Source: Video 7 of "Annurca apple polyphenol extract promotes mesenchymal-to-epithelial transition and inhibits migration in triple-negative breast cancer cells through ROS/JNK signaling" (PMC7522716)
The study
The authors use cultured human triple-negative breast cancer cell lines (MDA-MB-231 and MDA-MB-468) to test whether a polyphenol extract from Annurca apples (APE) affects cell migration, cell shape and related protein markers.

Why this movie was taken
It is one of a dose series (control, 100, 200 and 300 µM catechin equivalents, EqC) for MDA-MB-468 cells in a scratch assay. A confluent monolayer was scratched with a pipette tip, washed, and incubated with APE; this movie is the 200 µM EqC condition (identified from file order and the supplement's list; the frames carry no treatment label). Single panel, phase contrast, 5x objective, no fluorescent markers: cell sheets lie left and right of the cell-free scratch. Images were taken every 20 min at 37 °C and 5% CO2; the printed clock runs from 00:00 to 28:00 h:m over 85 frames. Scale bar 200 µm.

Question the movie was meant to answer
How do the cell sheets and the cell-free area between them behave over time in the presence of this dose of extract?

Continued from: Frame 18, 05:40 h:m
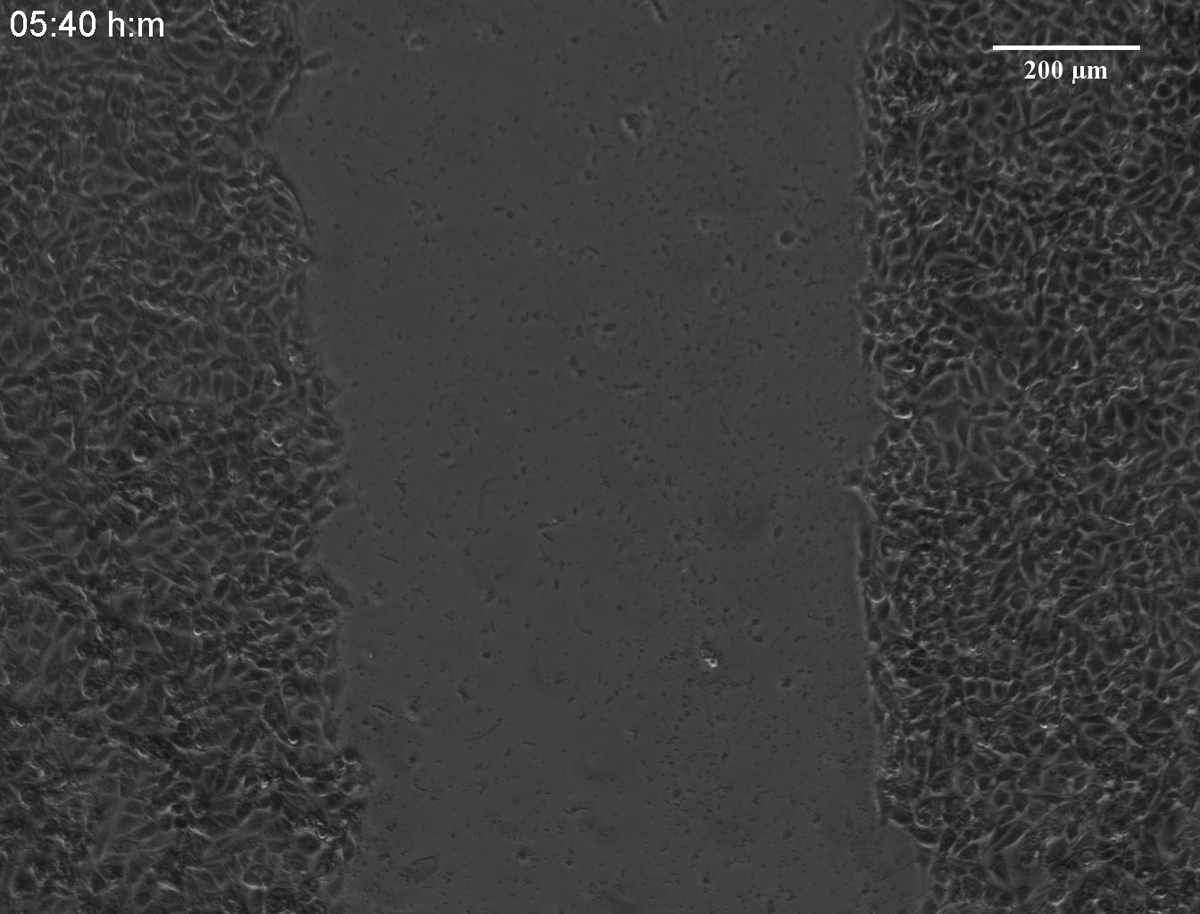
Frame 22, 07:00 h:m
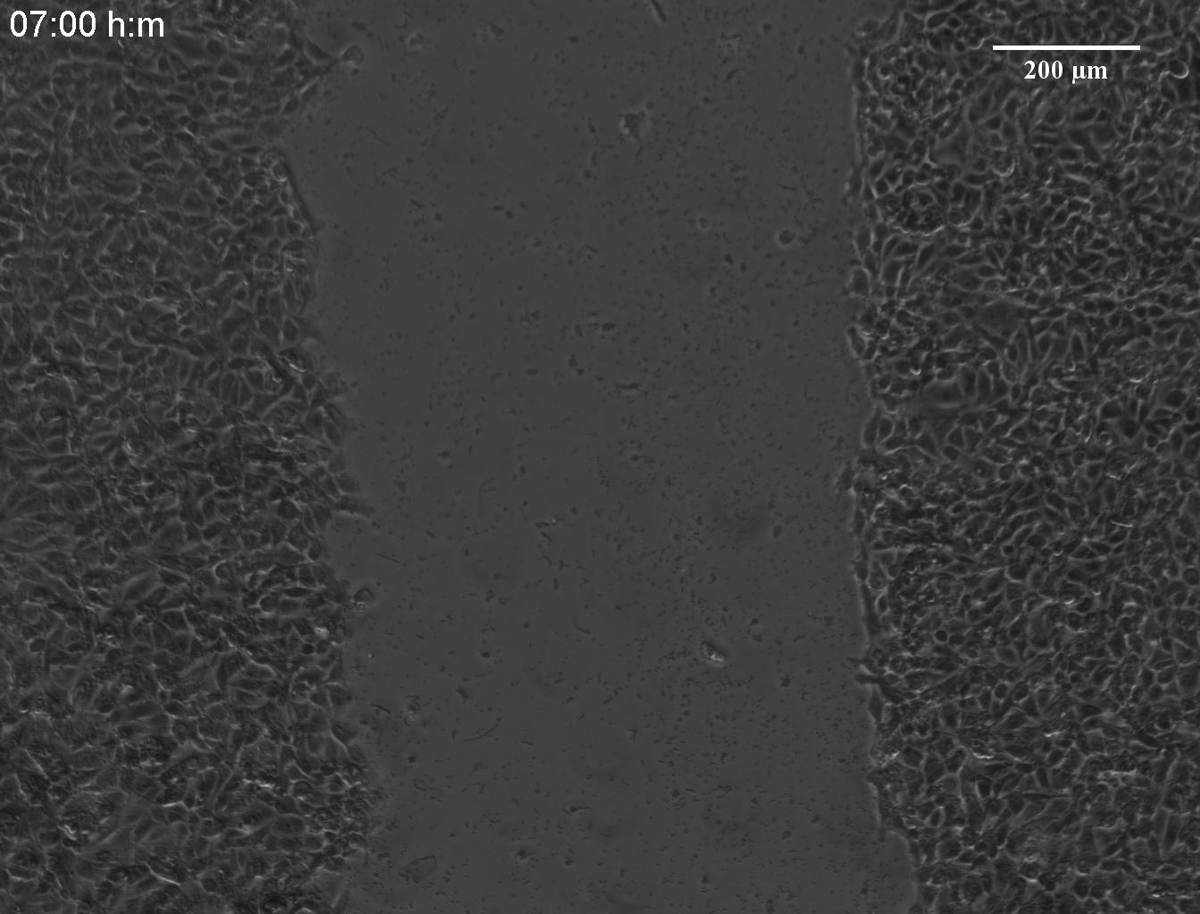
Both sheets continue their slow joined advance, and the possible leader cells on the quieter margin now look more convincing. Above the older notch, they reach roughly 30 µm farther out in 80 minutes, and the cells behind them have formed a broad-based wedge rather than a detached strand. This fits followers staying attached through junctions, although each could also be crawling on its own. The notch's base moves out too, while the border below straightens again, so its outward bowing was not sustained; edge tension may be holding it. Farther along, small points and bulges gain about 15-25 µm.

On the ragged side, most gains are 5-15 µm. Cells spread into the mouth of the notch, and smaller outlines occupy part of the flat area behind it, supporting inward movement by neighbours. The lobe's slender rim barely advances.

Neither sheet shows widespread rounding or new holes, so this dose permits coordinated movement; whether the slow pace reflects weaker motility or fewer divisions is unresolved.

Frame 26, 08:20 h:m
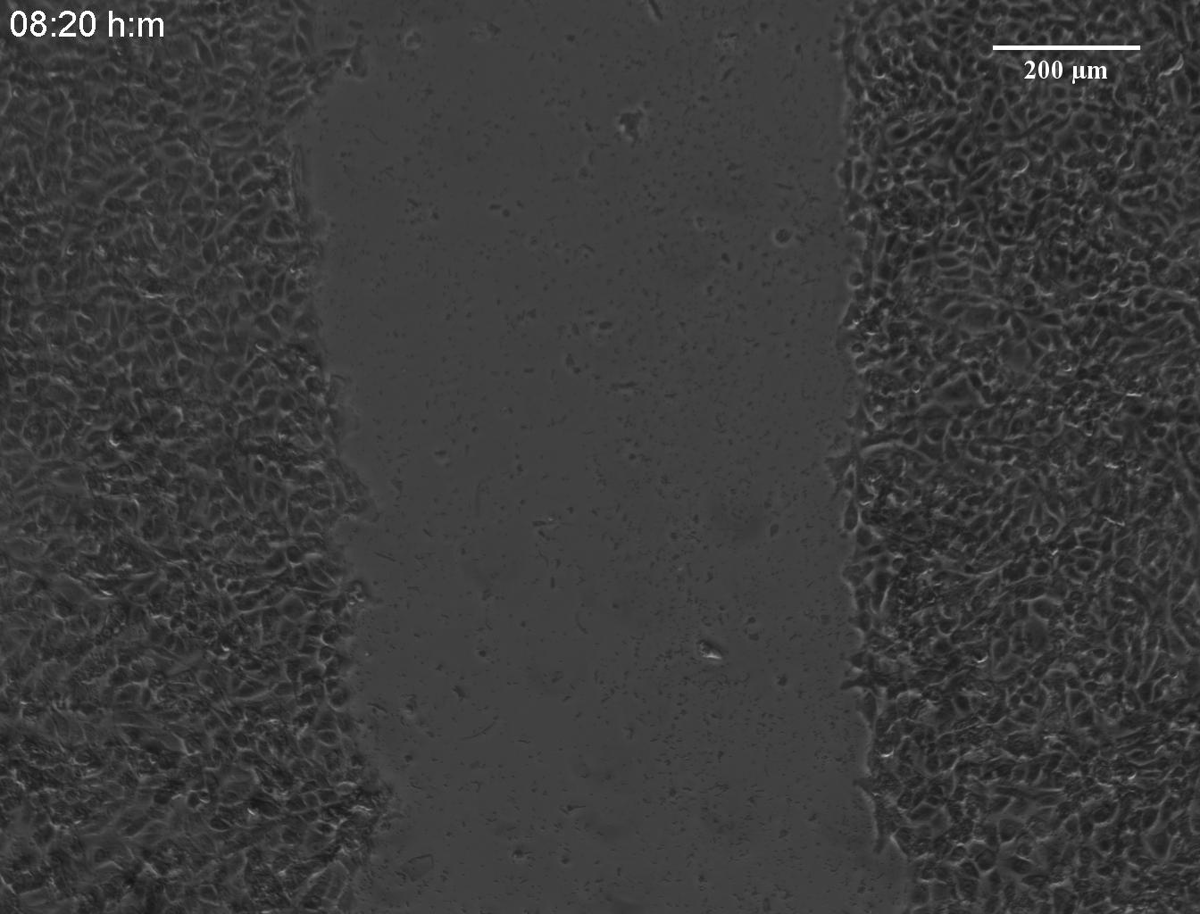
The crowded lobe on the ragged side, which had lagged, now joins the slow advance. Its smooth rim breaks into small, separate bulges as the slender border cells round out or turn away from lying along the wound, and most of it gains about 10-15 µm. Near the middle of the lobe, a dark, spiky cell or small group pushes out steadily by roughly 20 µm while still attached. Tension along the rim may be giving way to outward protrusion there, though only force or myosin data could show it. Just behind the bulge above, a long, smooth cell lies pointing toward the gap, as a stretched follower might.

The notch on this side is nearly levelled. On the opposite margin, several points gain about 10-35 µm; the wedge persists with a spiky tip but slows, while the older notch's base fills and its taut border becomes less distinct.

Both sheets stay joined without widespread rounding. The gap is now roughly 600-730 µm wide, about 17% narrower than at the start, so net closure remains slow.

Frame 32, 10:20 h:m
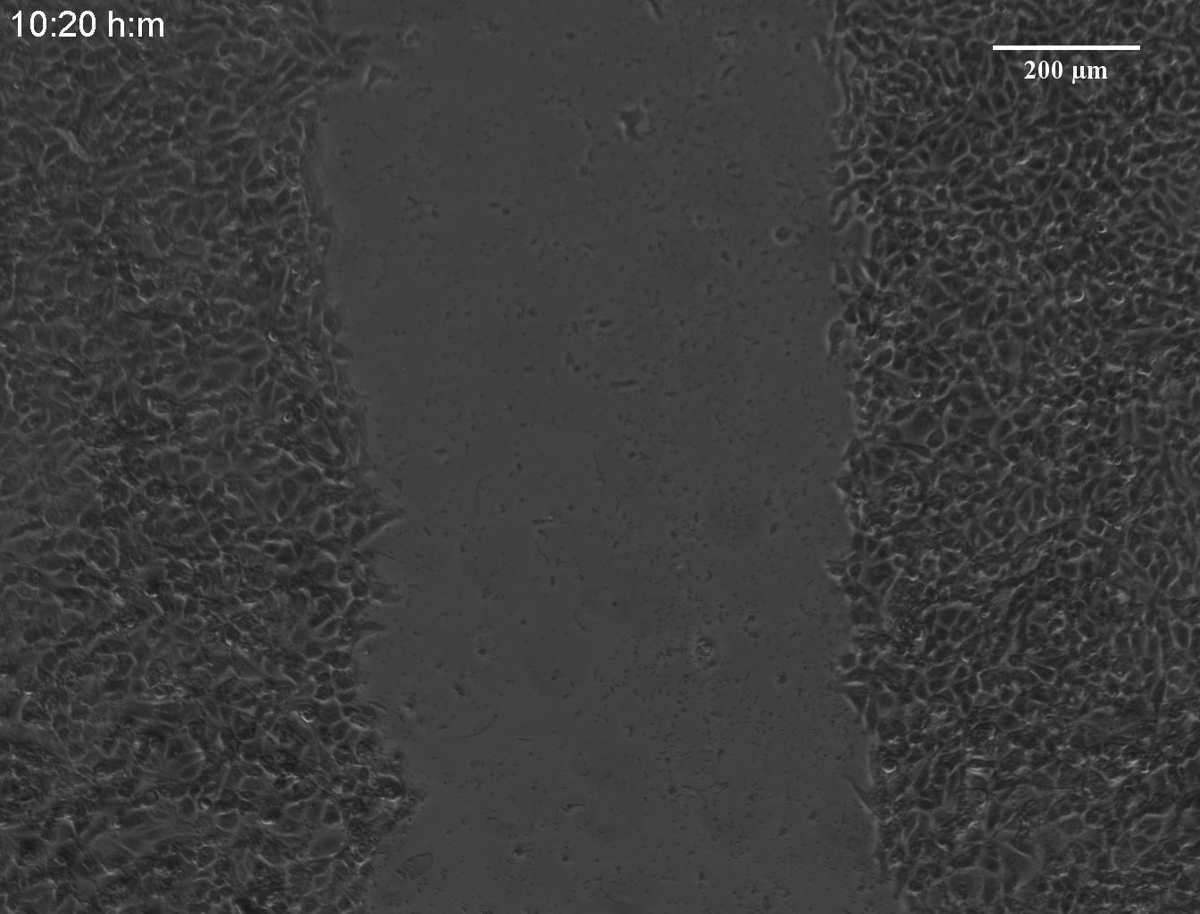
The sheets keep moving as joined fronts, but the advance is now lopsided: the margin that was quieter at first has become the main contributor. Much of its border gains about 25-40 µm in two hours, against mostly 5-25 µm on the initially ragged side.

On the faster side, the whole front travels rather than only its leaders. The recess beside the wedge moves out at least as far as the wedge's tip, so followers are catching up, although the spiky tip cell now looks only loosely attached. Slender cells again lie along the border below, so edge tension may persist while the edge moves. Farther along, several border cells end in points facing the gap, which suggests outward polarisation.

On the other side, the lobe's dark, spiky group stays extended but hardly advances, and the bulge above it flattens; these protrusions did not become lasting leaders.

The gap is now roughly 600-700 µm wide, without obvious widespread rounding or loss. Division may contribute but cannot be separated from crawling here.

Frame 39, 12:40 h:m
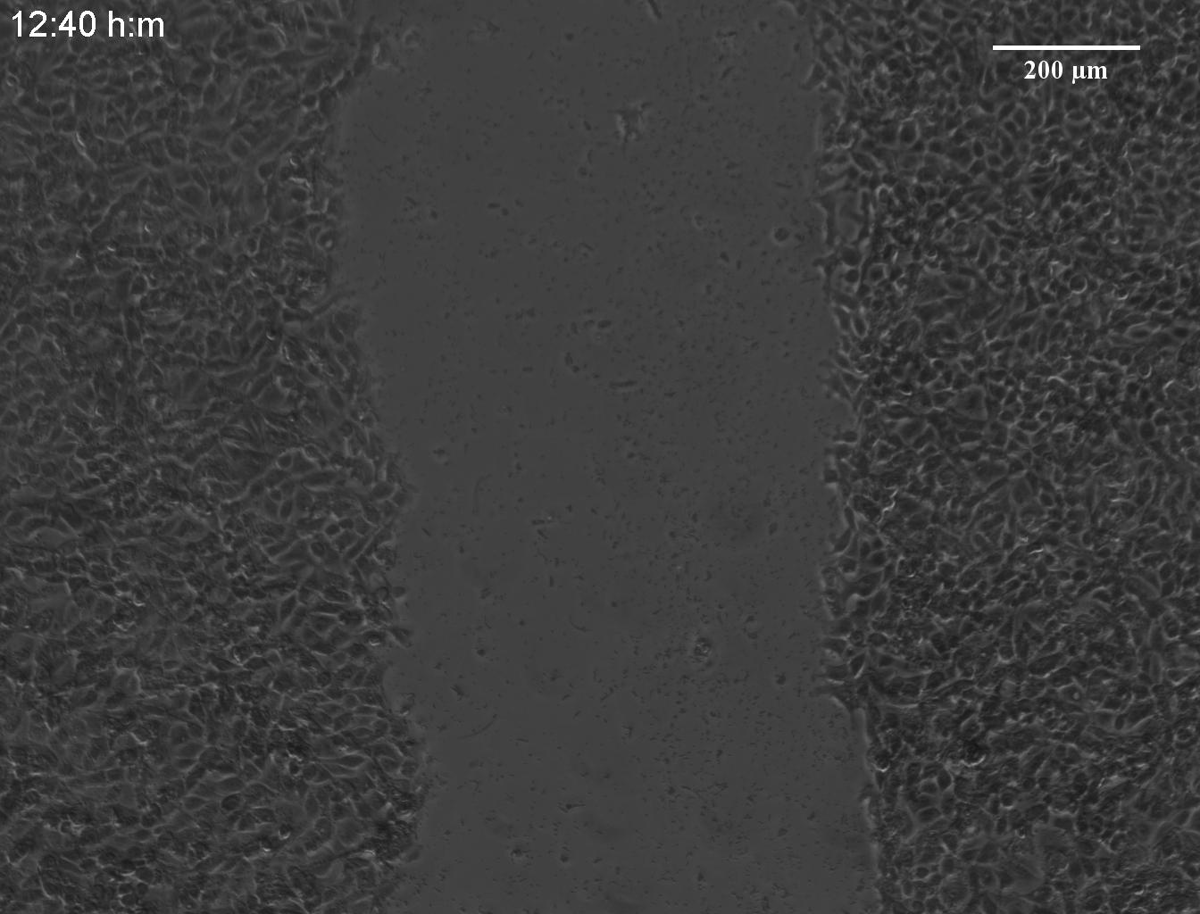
The sheets keep closing the gap as joined fronts, but border cells between the leading points now do most of the work. On the faster, initially quiet margin, recessed stretches gain roughly 25-45 µm in 140 minutes, while the wedge's tip and most outward points gain 10 µm or less. The wedge's tip cell loses its join with the sheet by about 11:00 and turns compact with one side process, yet it stays put as the neighbours draw level by 12:40: a leader that outran its followers without travelling on alone. Followers are probably crawling or spreading into the recesses; in other epithelia, actomyosin cables also pull concave edges forward, but no marker shows one here.

On the initially ragged side, most gains are 10-25 µm. The lobe's dark, spiky group persists and creeps outward as cells fill in above it, so it outlasts the other protrusions on this side. Below it, a slender process folds back into a smooth rim, a protrusion that failed to hold.

The gap is now roughly 550-650 µm wide, with both sheets cohesive and no widespread rounding. It has lost about a quarter of its width, against about 40% by this time in the companion untreated movie, so closure here is slower than in that single field.

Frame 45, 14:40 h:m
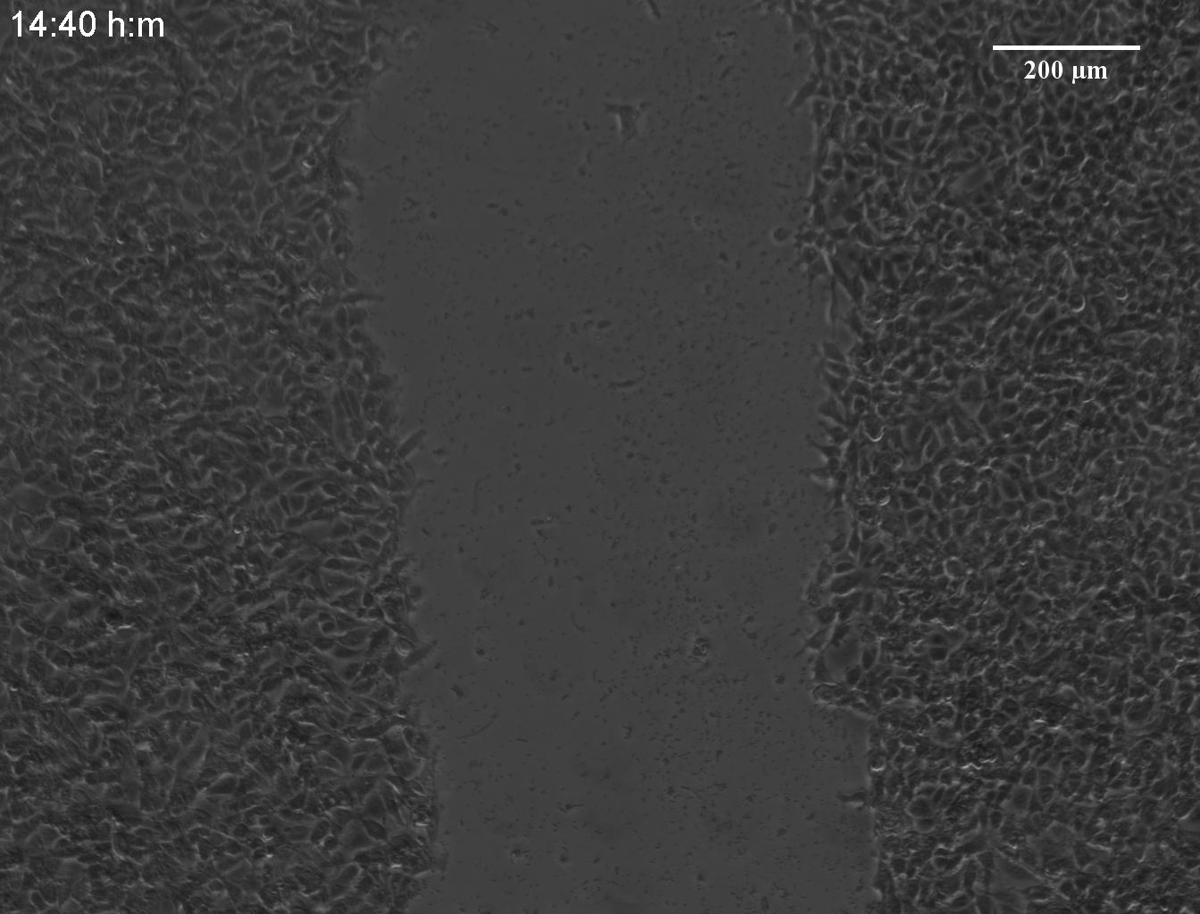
Border cells on both sheets now polarise more clearly toward the gap, and single pointed protrusions appear along fronts that still move as joined sheets. On the faster, initially quiet margin, most of the edge gains about 10-30 µm in two hours. Several slender cells there have turned to aim into the gap, with similarly elongated neighbours behind them, as expected if crawling contributes as well as spreading.

On the initially ragged side, most gains are 10-25 µm. Fine spikes appear along its middle stretch, although slender cells just above still lie parallel to the wound. The lobe's dark, spiky group sharpens into a shelf beside a smooth rim that barely moves, then keeps its lead as a cell behind it spreads into a broad, smooth patch by about 14:20. One thin process now pokes from that rim, so edge tension, if present, does not prevent protrusion.

The gap is roughly 510-620 µm wide. Without widespread rounding, this dose still permits polarity and adhesion. The loss of width so far, about 30% against about 47% in the companion untreated movie, points to slower closure, not to a block.

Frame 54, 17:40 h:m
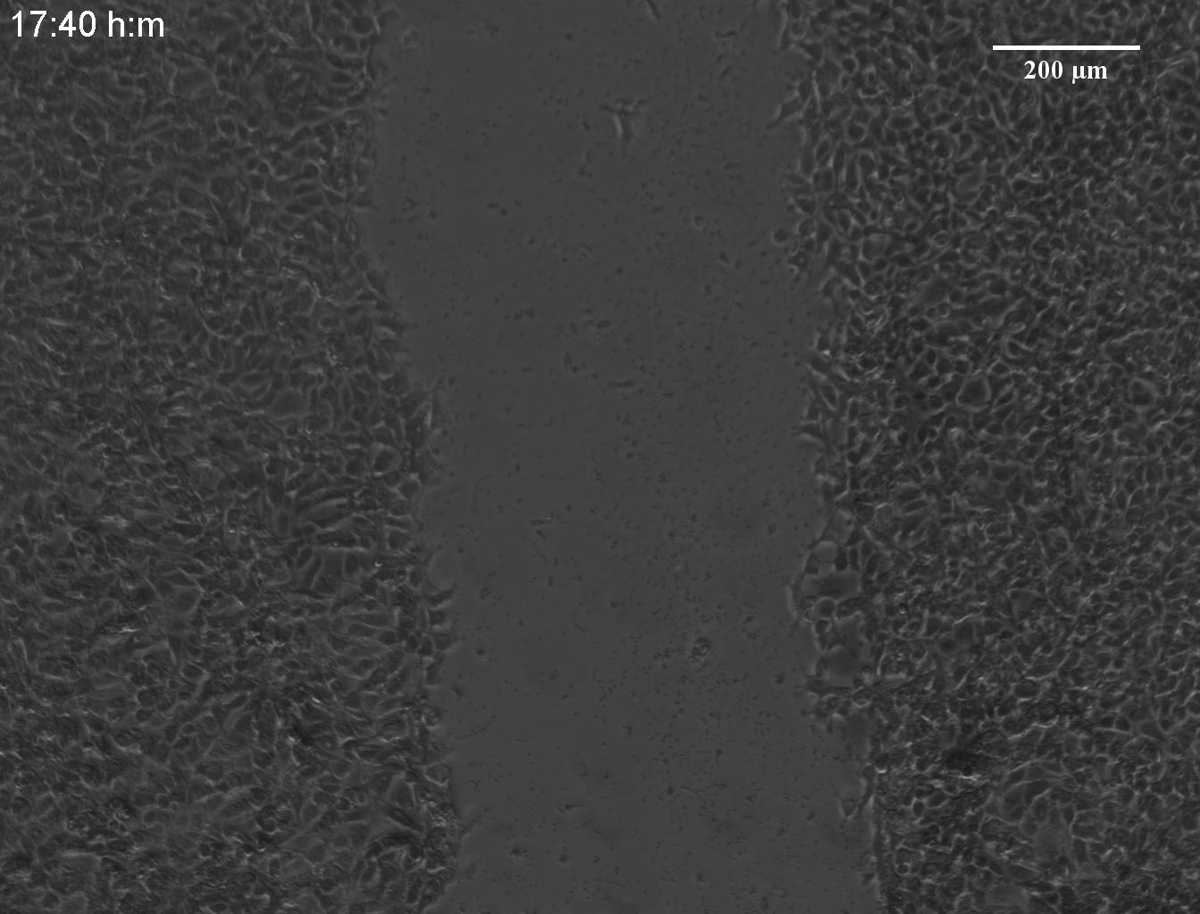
Border cells now spread flat as well as poke out, while the joined fronts keep moving. On the initially ragged side, the lobe's shelf changes its make-up: the smooth area behind its front is joined by at least two more, first apparent around 16:00 and enlarging afterwards, until narrow cells form a mesh around them. These areas are consistently darker than the bare substrate, with rounded bright edges, so they are probably very thin, widely spread cells rather than holes. Similar flat cells lie among narrow ones at the front of the companion untreated sheet, so the extract is not needed to produce them. A faint, rounded edge bulges from the shelf, and similar fans appear on the opposite margin, the first plausible broad lamellipodia.

Much of that opposite margin gains roughly 20-45 µm in three hours; the ragged side gains about 0-30 µm, least along its smooth rim. Dark patches emerge inside both sheets by 17:20, probably crowding or buckling, as seen earlier.

The gap is about 450-570 µm wide, with no widespread rounding, so the shelf looks like spreading and stretching rather than cell death.

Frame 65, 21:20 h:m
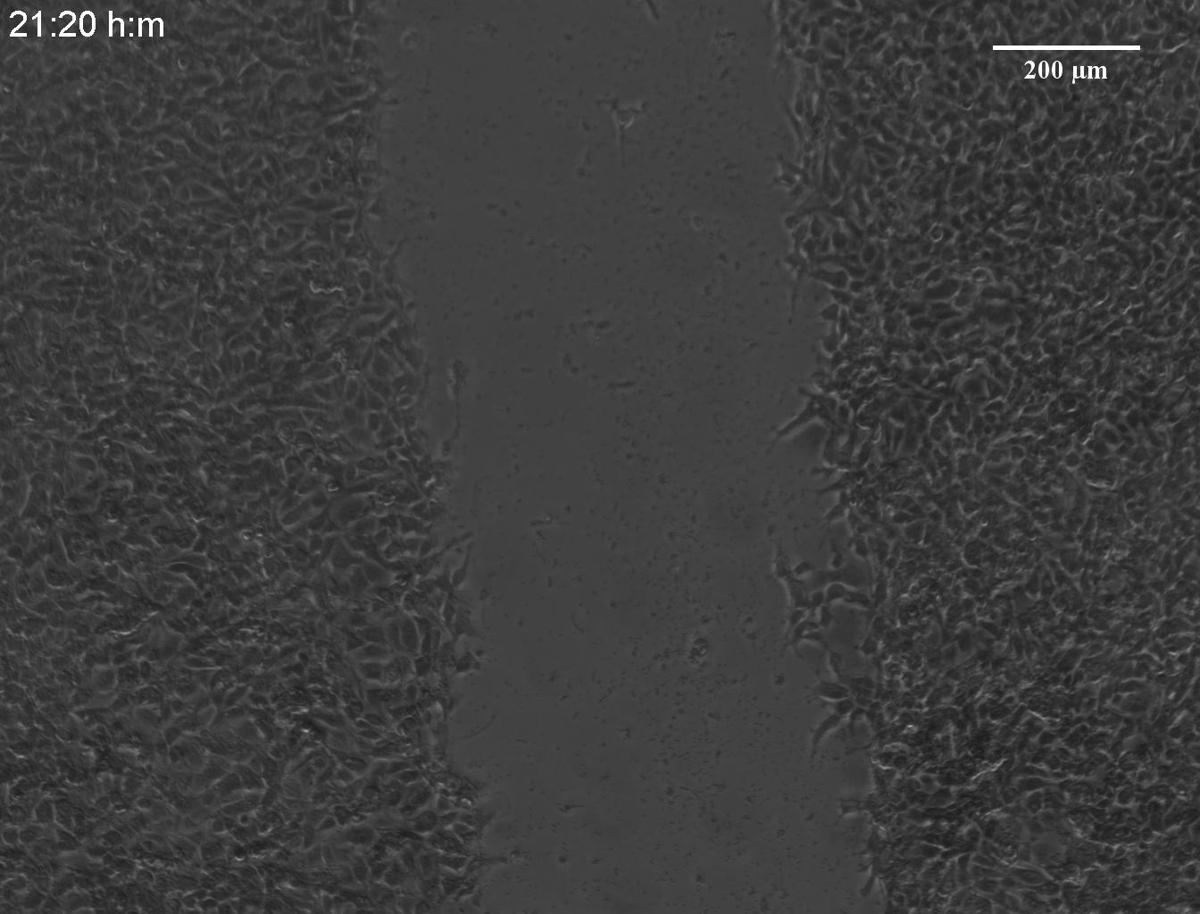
The initially ragged sheet has stopped making net progress and its front is reorganising, while the opposite sheet keeps creeping forward as a joined edge. Within the lobe's shelf, narrow cells draw out into thin, branched strands around smooth areas that enlarge. These areas stay darker than the open substrate, so they probably still hold very thin, flattened cells, even where the uppermost one now borders the gap. Stretches of the darker border near the shelf pull back about 15-40 µm as its tip and a new forked group above reach only about 15-30 µm outward; part of this apparent retreat may be cells flattening until phase contrast hardly shows them. Tips probably hold their adhesions while cell bodies contract or spread behind them; weaker cell-cell adhesion is possible, but untreated sheets also show strands around flat cells at their front by now. The shelf's rounded fan has given way to spikes.

The opposite sheet gains mostly 10-45 µm, and a spindle-shaped cell emerges ahead of it, lying along the edge with a long process back toward it. The gap is roughly 410-560 µm wide. Without widespread rounding, the change looks local, not mass death.

